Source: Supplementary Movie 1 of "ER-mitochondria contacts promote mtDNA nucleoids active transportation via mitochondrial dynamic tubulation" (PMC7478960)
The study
The authors use live-cell super-resolution imaging to ask how mitochondrial DNA, packed into nucleoids, is distributed through the mitochondrial network. They focus on mitochondrial dynamic tubulation (MDT), a process they described earlier in which the motor KIF5B draws thin tubules out of mitochondria along microtubules.

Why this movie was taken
It belongs to the first, descriptive part, in live Cos-7 cells with no knockdown mentioned. TOM20-GFP (green) marks mitochondria; TFAM-mCherry (magenta, pale where it overlaps green) marks nucleoids. Imaging is by grazing incidence structured illumination microscopy (GI-SIM). After a title card, two fields appear side by side, each with its own clock (apparently min:s; last readings 00:05 left, 00:14 right). The methods give a single focal plane, one image per second for up to 2 min. Scale bar 1 µm. The arrowheads are not explained for this movie; in Movie 2, yellow marks nucleoids and white marks tubulation, so the same is likely here.

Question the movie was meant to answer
Where do tubules start on a mitochondrion, and is there any spatial relation to the nucleoids?

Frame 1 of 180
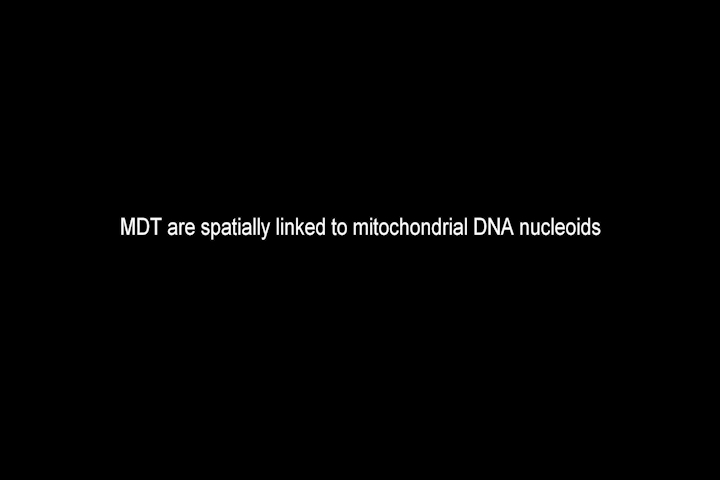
Mitochondria in a Cos-7 cell form a branching network of double-membraned tubules, and each carries many copies of its own small genome, packed by the DNA-binding protein TFAM into compact nucleoids inside the matrix. Nucleoids sit behind two membranes, and in other work they are found attached to the inner one, so they cannot simply diffuse through the cell; their spread depends on how the mitochondria themselves grow, fuse and divide. Dynamic tubulation is one way the network is remodelled: the kinesin KIF5B grips the outer surface and walks along a microtubule, drawing out a thin membrane tubule that can extend the network and, potentially, carry DNA with it. TOM20-GFP, in the outer membrane, will report the mitochondrial outline and any new tubule, while TFAM-mCherry will report where the nucleoids lie. The test is whether tubules emerge beside nucleoids more than chance would allow, which is not trivial, because nucleoids are numerous and some would lie near any site. Two example fields can show proximity, but not frequency or cause.

No cell is visible yet: the opening card only states the authors' conclusion, that tubulation is spatially linked to nucleoids, so the state of the network remains unknown.

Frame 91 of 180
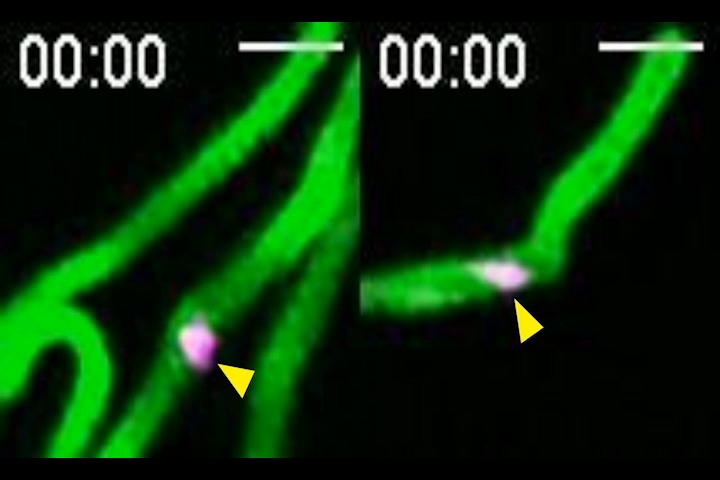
At the start of both recordings the mitochondria are smooth, intact tubules about 0.4 µm wide, and no thin tubule is yet being drawn from the membrane near either marked nucleoid. Each field has one prominent TFAM-labelled nucleoid: in the left cell region it lies at a shallow bend, against one side of the mitochondrion, and in the right it lies along one limb just short of a sharp bend. TFAM overlaps the TOM20-outlined mitochondrion, as expected for DNA in the matrix. The bends could reflect motor pulling or anchoring to microtubules or ER, but neither is labelled, and a still shape cannot show force.

Nucleoids are sparser here than my earlier caution implied: several micrometres of mitochondrion carry only one obvious spot, so a tubule emerging beside it would be less easily put down to crowding. The fields were selected, though, and dimmer nucleoids may be missed. This is the baseline for judging any outgrowth.

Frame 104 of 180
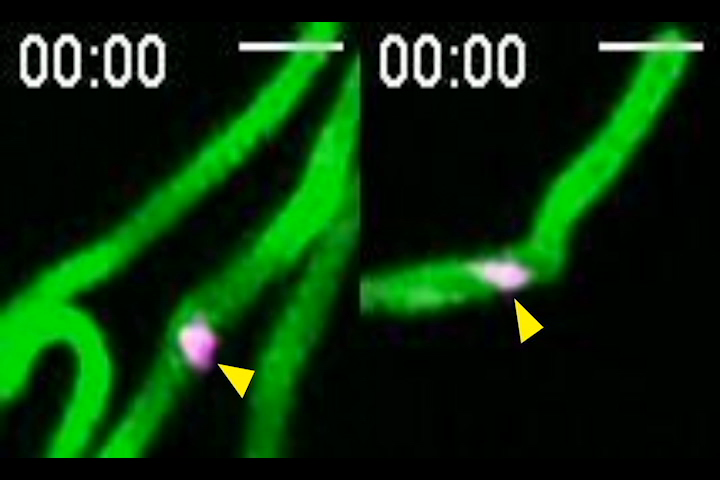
The mitochondria and their two marked nucleoids have not had time to do anything: both clocks still read 00:00, so this is the starting image held on screen. The lack of movement is therefore no evidence that the nucleoids are anchored or that the membrane is quiet.

The held image does refine one point in my last note. In the left cell region the TFAM signal overlaps TOM20 only in part, and its outer edge reaches slightly past the outlined mitochondrion. Matrix DNA must still lie inside the outer membrane, so the membrane there is perhaps bulging slightly with little TOM20 over it, or the two channels are slightly offset. Only a tubule later growing from that side would favour a real bulge, and none is present yet.

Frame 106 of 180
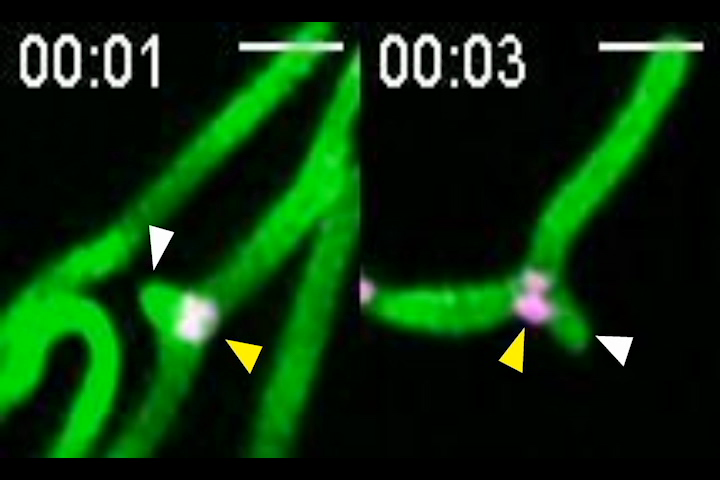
In both cell regions the mitochondrion has begun to push out a short side branch, and the marked nucleoid sits at its base. The branch is about 0.4–0.5 µm long, after 1 s on the left and within 3 s on the right. The left branch's speed fits a kinesin such as KIF5B pulling membrane along a microtubule, though neither is labelled. No clear TFAM spot is visible in either tip, so the DNA marks the base without yet entering the tubule.

The nucleoids also moved, but partly with everything around them. The left one shifted about 0.25 µm; neighbouring mitochondria shifted 0.12–0.15 µm roughly the same way, so only about half is its own. The right one moved about 0.4 µm to the bend where the branch emerges, while its whole limb was displaced sideways and another nucleoid came into view at the limb's far end. The limb may therefore have slid toward the bend carrying its DNA. Whether the nucleoids arrived before the pulling began is unresolved. The right TFAM signal now forms two spots, perhaps a dividing nucleoid, or two neighbours now resolved.

The left branch emerges opposite the overhanging TFAM edge, so my suggested bulge there was not the start of this tubule.

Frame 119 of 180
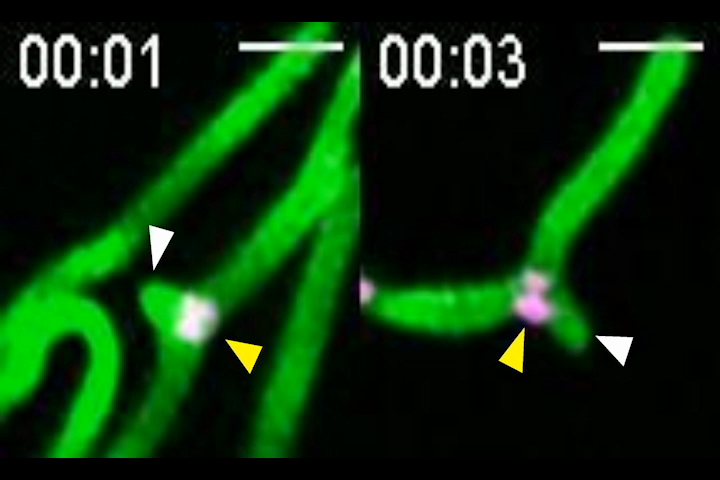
The mitochondria and their nucleoids have not changed, because no recorded time has passed: the clocks still read 00:01 and 00:03, and the same pair of images is being held. The steady branches therefore do not show that pulling has stalled, and TFAM staying at their bases does not show that the nucleoids are tethered there.

The held image does show that the two branches differ in form. The left one is a blunt cone, broad where it leaves the parent mitochondrion beside the nucleoid, whereas the right one is narrower and carries less TOM20 signal than its parent limbs. A cone is what membrane pulled from a small patch would probably form before drawing into a thin tubule, so the left branch may be at an earlier stage. The right branch could equally lie partly out of the focal plane. Later images must show whether the branches lengthen, and whether DNA follows.

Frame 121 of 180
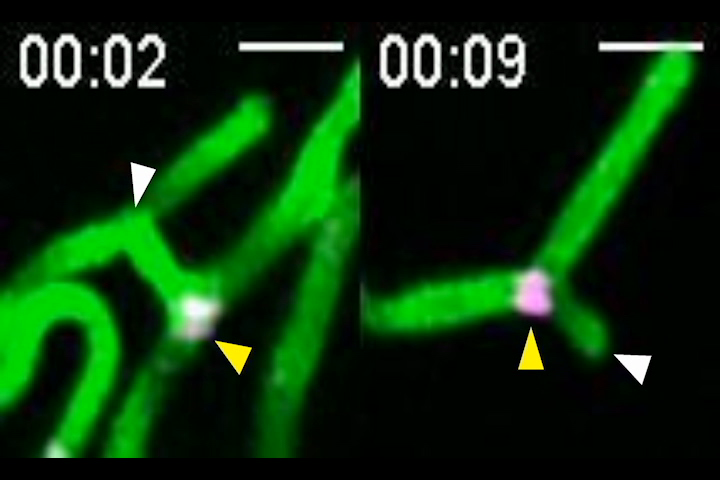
In the left cell region, the mitochondrion has drawn its blunt cone into a tubule about 1.1 µm long that now meets the neighbouring mitochondrion. The tip advanced about 0.7 µm in 1 s, within the range of kinesin-1 motors, so KIF5B pulling remains a good candidate. TOM20 runs unbroken from tubule to neighbour, which would fit a new network junction, but outer-membrane continuity at this resolution cannot separate fusion from tight contact or show that the matrices have joined. The neighbour's far limb now ends about 1 µm short of its earlier reach: it may have retracted, broken or left the focal plane.

The TFAM-labelled nucleoid stays at the tubule's base, so the membrane extends without carrying this DNA along.

The right branch gains only about 0.1–0.2 µm over 6 s, perhaps because pulling is weak or resisted, while its parent's upper limb straightens. Its nucleoid also stays at the junction; the two TFAM spots are one again, which weakens my suggestion that it was dividing.

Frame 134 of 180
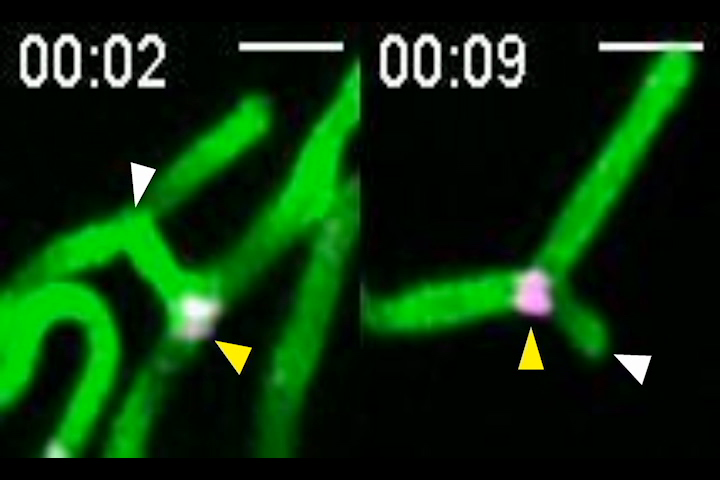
The mitochondria show no further change because no recorded time has passed: the clocks still read 00:02 and 00:09. The still-connected left tubule therefore does not yet show that its junction is stable, and the short right branch has not been shown to stall.

The held image does qualify my description of the left outgrowth. Its tubule is about 0.3–0.4 µm wide, close to an ordinary mitochondrion, and carries TOM20 at least as strongly as the parent limbs beside the nucleoid. Outer membrane has therefore moved into it with its import receptors, rather than only a fine thread being stretched out. The parent is dimmer on both sides of the nucleoid, perhaps because membrane was drawn from there, though limbs tilting out of the focal plane would look the same. The neighbour also dims just beyond the junction, so its far limb may be only weakly connected or dipping out of focus.

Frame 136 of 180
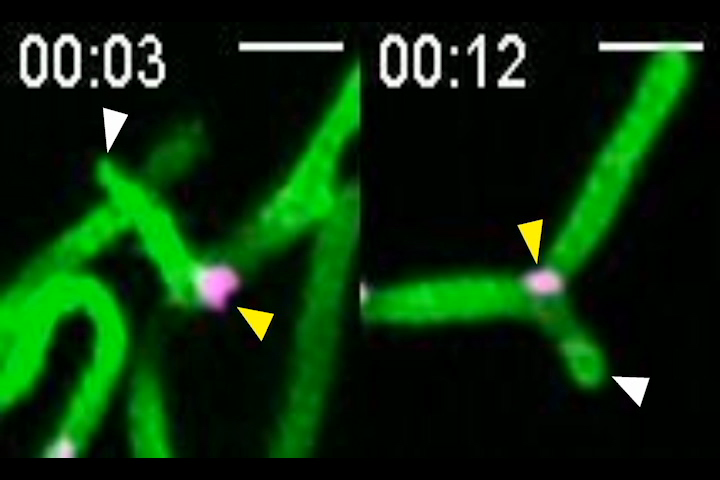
The left mitochondrion keeps extending its tubule, which has passed its neighbour rather than stopping there. The tip advances about 0.6 µm in 1 s, close to its earlier speed, and ends in a tapered point beyond the crossing, as expected if KIF5B, unlabelled here, is still pulling at the front. This weakens my suggestion of a new network junction: the two mitochondria may simply cross, though contact or fusion there is not excluded. The neighbour's far limb is shorter and much dimmer, so it is probably sinking out of focus, perhaps while also retracting.

At the same time the tubule's base loses its visible link to the parent's lower limb, just beside the nucleoid, where TOM20 had already thinned. This could be division of the parent, or a bridge too thin or too deep to see. The nucleoid shifts about 0.35 µm, not into the tubule; part of that is shared with the mitochondria around it.

The right branch gains about 0.3 µm in 3 s and keeps a thin neck behind a swollen tip. Its TFAM signal falls by about half, leaving only the spot facing away from the branch. DNA cannot vanish that fast, so this looks like two nucleoids, one of which has probably left the focal plane. In both mitochondria, marked DNA still tracks the tubule's origin, not its tip.

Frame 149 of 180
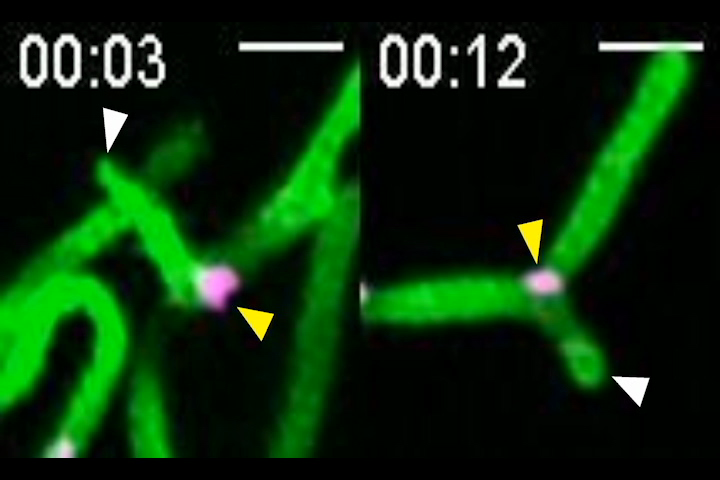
The mitochondria and their nucleoids show no new change, because no recorded time has passed: the clocks still read 00:03 and 00:12. The unmoving tips are therefore no sign that pulling has stopped.

The held image does sharpen the question of how the left mitochondrion is now connected. TOM20 is reduced to a faint haze over roughly 0.7 µm between the tubule's base and the lower limb, yet the limb itself reappears beyond that gap as strongly labelled as before. The limb as a whole has therefore not sunk out of focus; only the link has gone. The parent may have divided next to its nucleoid, which would make the tubule a free arm of the upper limb rather than a side branch. A bridge drawn thin to feed the outgrowth, or arching out of the focal plane, would look the same.

In the right branch, TOM20 outlines the swollen tip around a dimmer centre, as expected if outer membrane encloses some internal volume there. The tip shows no clear TFAM spot, so any matrix in it has probably arrived without a nucleoid.

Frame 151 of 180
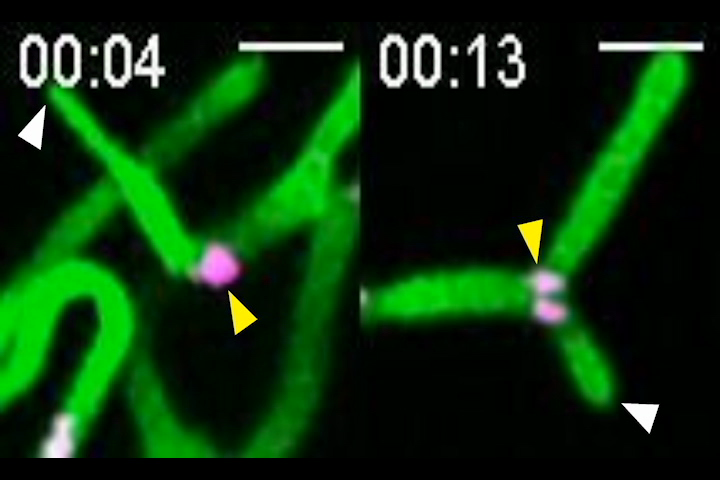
The left mitochondrion is extending its tubule faster: the tip advances about 0.85 µm in 1 s, still plausible for a KIF5B-driven pull. The tubule is now about 2.2 µm long, with a slender outer half, about 0.2 µm wide, beyond its wider base, as expected if membrane is pulled from the tip faster than more can flow in to widen it. The neighbour's far limb is back in view across the crossing, so it had mainly left focus rather than broken or retracted, and simple crossing now looks likelier than a new junction. The parent's lower limb stays cut off from the tubule's base, and its far part now meets the mitochondrion beyond it in a loop.

The nucleoid shifts less than 0.2 µm, nearly the same as the unbranched hairpin-shaped mitochondrion nearby, so this step is mostly shared motion rather than DNA dragged by the tubule. That hairpin carries a nucleoid of its own, partly in view since 00:02, with no tubule beside it: a nucleoid alone does not ensure an outgrowth.

The right branch gains about 0.2 µm, and its swollen tip evens out. Its second TFAM spot is back, about 0.3 µm from the first and at the branch's mouth, which favours two neighbouring nucleoids moving in and out of focus over one dividing. Neither is near the tip.

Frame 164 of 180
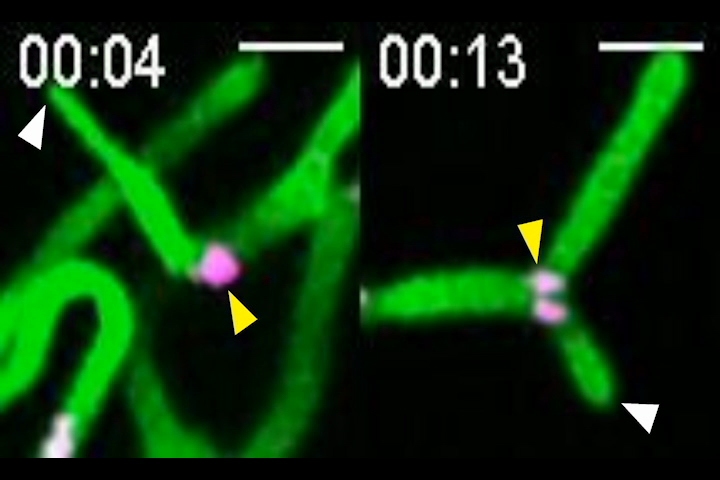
The mitochondria and their nucleoids show no new change because no recorded time has passed: the clocks still read 00:04 and 00:13. The steady tips therefore do not show that pulling has ended.

The held image does show a size mismatch in the left mitochondrion. Its TFAM spot is about 0.4 µm across, as wide as the tubule's base and about twice the width of its slender outer half. Other work puts single nucleoids at about 0.1 µm (PMC7762947) or, in HeLa cells, commonly near 0.3 µm with several genomes each (PMC10082775), so this may be a large nucleoid, a cluster, or one enlarged by blur or strong TFAM-mCherry signal. Bulk might slow its entry into the thin part, but is unlikely to forbid it: in the authors' second movie, nucleoids do travel along slender tubules, some of them trailing well behind the tip at first. Attachment to the inner membrane would also explain the position at the base.

In the right mitochondrion, one TFAM spot faces the upper limb and the other the new branch. That arrangement could let DNA be shared between them, but no separation along the branch is visible.

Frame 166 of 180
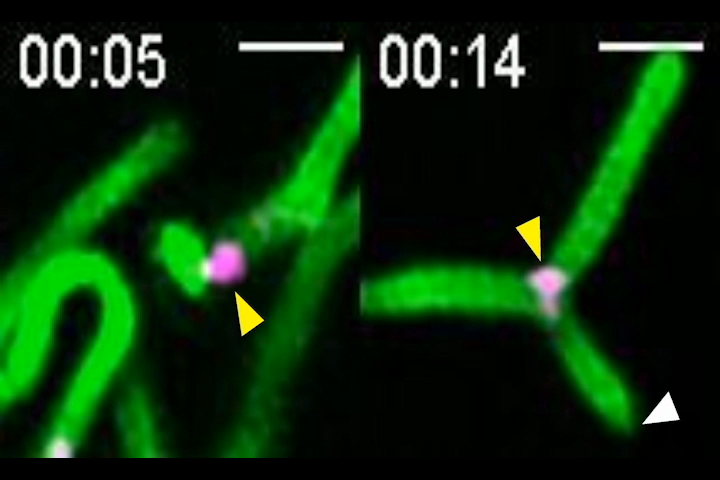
The left mitochondrion appears to have lost its long tubule: within 1 s the reach from the nucleoid falls from about 2.4 µm to a blunt stub of about 0.7–0.8 µm. The stub is as wide as an ordinary mitochondrion, and no detached fragment is visible. This fits membrane tension pulling the tubule back after the motors, probably KIF5B, let go; in other Cos-7 cells most tubules are retrieved, but about a fifth break off, roughly half of those where tubule meets body (PMC10998583). The stub outlines only about a third of the tubule's area, so the missing membrane must have flowed into the parent, left the focal plane or broken away. The neighbour's far limb also shortens by about 1 µm in the same second, which makes a focus change a real possibility. The TFAM-labelled nucleoid moves only about 0.1 µm and stays beside the stub, so no visible part of that DNA has been carried elsewhere.

The right branch, by contrast, is still speeding up, gaining about 0.3 µm to reach roughly 1.4 µm, behind a narrow neck. Its two TFAM spots are again one, tapering into the branch's mouth, which argues against a completed nucleoid division; DNA may be starting to enter, or the lower nucleoid is tilting out of focus again. None reaches the tip.

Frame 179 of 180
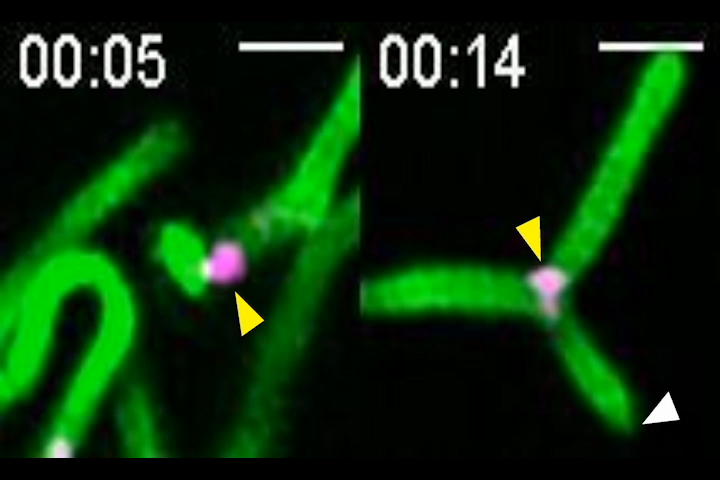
The mitochondria and nucleoids show no new change, because the clocks still read 00:05 and 00:14, so whether the left tubule regrows or the right branch matures into a lasting arm is not shown.

The held image helps with what the left stub is joined to. TOM20 is bright in the stub and dim around the nucleoid, but a weak signal, about half as strong as in the upper limb, runs on from the nucleoid to that limb. A lobe of TFAM also reaches onto the stub itself. The nucleoid therefore appears to bridge stub and upper limb inside one thinly labelled stretch of mitochondrion, which favours a stub still joined to the upper limb over a separate piece, although one focal plane cannot prove it. No such link leads to the lower limb, which still ends short of the nucleoid.

Taken together, both outgrowths began beside a nucleoid that stayed near the base while the tip advanced: one long and short-lived, one slower and still present. That supports a spatial link, but two chosen examples cannot show whether nucleoids help start tubules or share a favourable site, such as an ER contact, and neither tip visibly carried DNA.

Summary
Mitochondria carry their DNA in TFAM-packed nucleoids enclosed by two membranes. Motors can remodel the network by drawing membrane out as tubules. At 00:00 neither marked mitochondrion has a side branch.

On the left, a blunt cone emerges beside a nucleoid by 00:01. It lengthens at roughly 0.6–0.85 µm per second, crosses a neighbouring mitochondrion and is about 2.2 µm long, with a slender outer half, at 00:04. Such speeds suit kinesin-1, although KIF5B and microtubules are unlabelled. By 00:03 the base has lost its visible link to the parent's lower limb. At 00:05 only a short, wide stub remains, probably after retraction, though focus loss or breakage is possible.

On the right, a branch is present at 00:03 and speeds up gradually, from about 0.03 µm per second to 0.3 µm in the last second, reaching roughly 1.4 µm at 00:14. In both mitochondria TFAM stays around the tubule's base while TOM20-labelled membrane advances. Neither tubule visibly delivers DNA or forms a confirmed new connection.

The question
Partly. In both examples the tubule starts on the side of a mitochondrion, next to a nucleoid. Frame 91 shows both mitochondria before outgrowth, frame 106 the first short branches with TFAM at their bases, and frames 134 and 151 the tips advancing while TFAM stays near the origin. On the right, the nucleoid had moved about 0.4 µm to the branching bend by 00:03, perhaps with its limb, so which arrived first is unknown. The hairpin-shaped mitochondrion on the left also carries a nucleoid, in view from 00:02, without any tubule beside it.

The movie thus illustrates a spatial link but cannot show how common it is, since both fields were chosen. It also cannot show whether nucleoids promote tubulation or share its site: the authors' fourth movie places ER tubules where tubulation starts. Separating these needs counts of all tubules against randomly placed sites, and perturbation of nucleoids and of ER contacts.

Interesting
First, the left nucleoid moves about 0.6 µm between 00:01 and 00:05, but an unbranched mitochondrion nearby moves about 0.45 µm in nearly the same direction. Most of the shift is therefore probably shared motion, not DNA dragged by tubulation; confidence is moderate, because a more distant fork moves little. In the authors' second movie nucleoids do enter tubules, some trailing the tip for seconds, so five seconds may simply be too short. Tracking nucleoids with and without KIF5B, against an inner-membrane marker, would test it.

Second, the TOM20 link between the left nucleoid and the lower limb thins at 00:02 and is almost gone from 00:03, while the limb beyond stays bright and the link to the upper limb persists. The parent may have divided beside its nucleoid as the tubule pulled. Confidence is low to moderate, because a bridge arching out of focus looks similar. Volumetric imaging with matrix and DRP1 markers, plus matrix photoactivation to check continuity, would separate these.

Third, the right TFAM signal alternates: two spots at 00:03, merged at 00:09, one spot with half the signal at 00:12, two at 00:13, one tapering spot at 00:14. Loss and return of half the signal fits two neighbouring nucleoids, one passing in and out of the focal plane, better than one dividing. Confidence is moderate. Fast three-dimensional imaging with a DNA dye and a replication marker such as Twinkle could distinguish them.

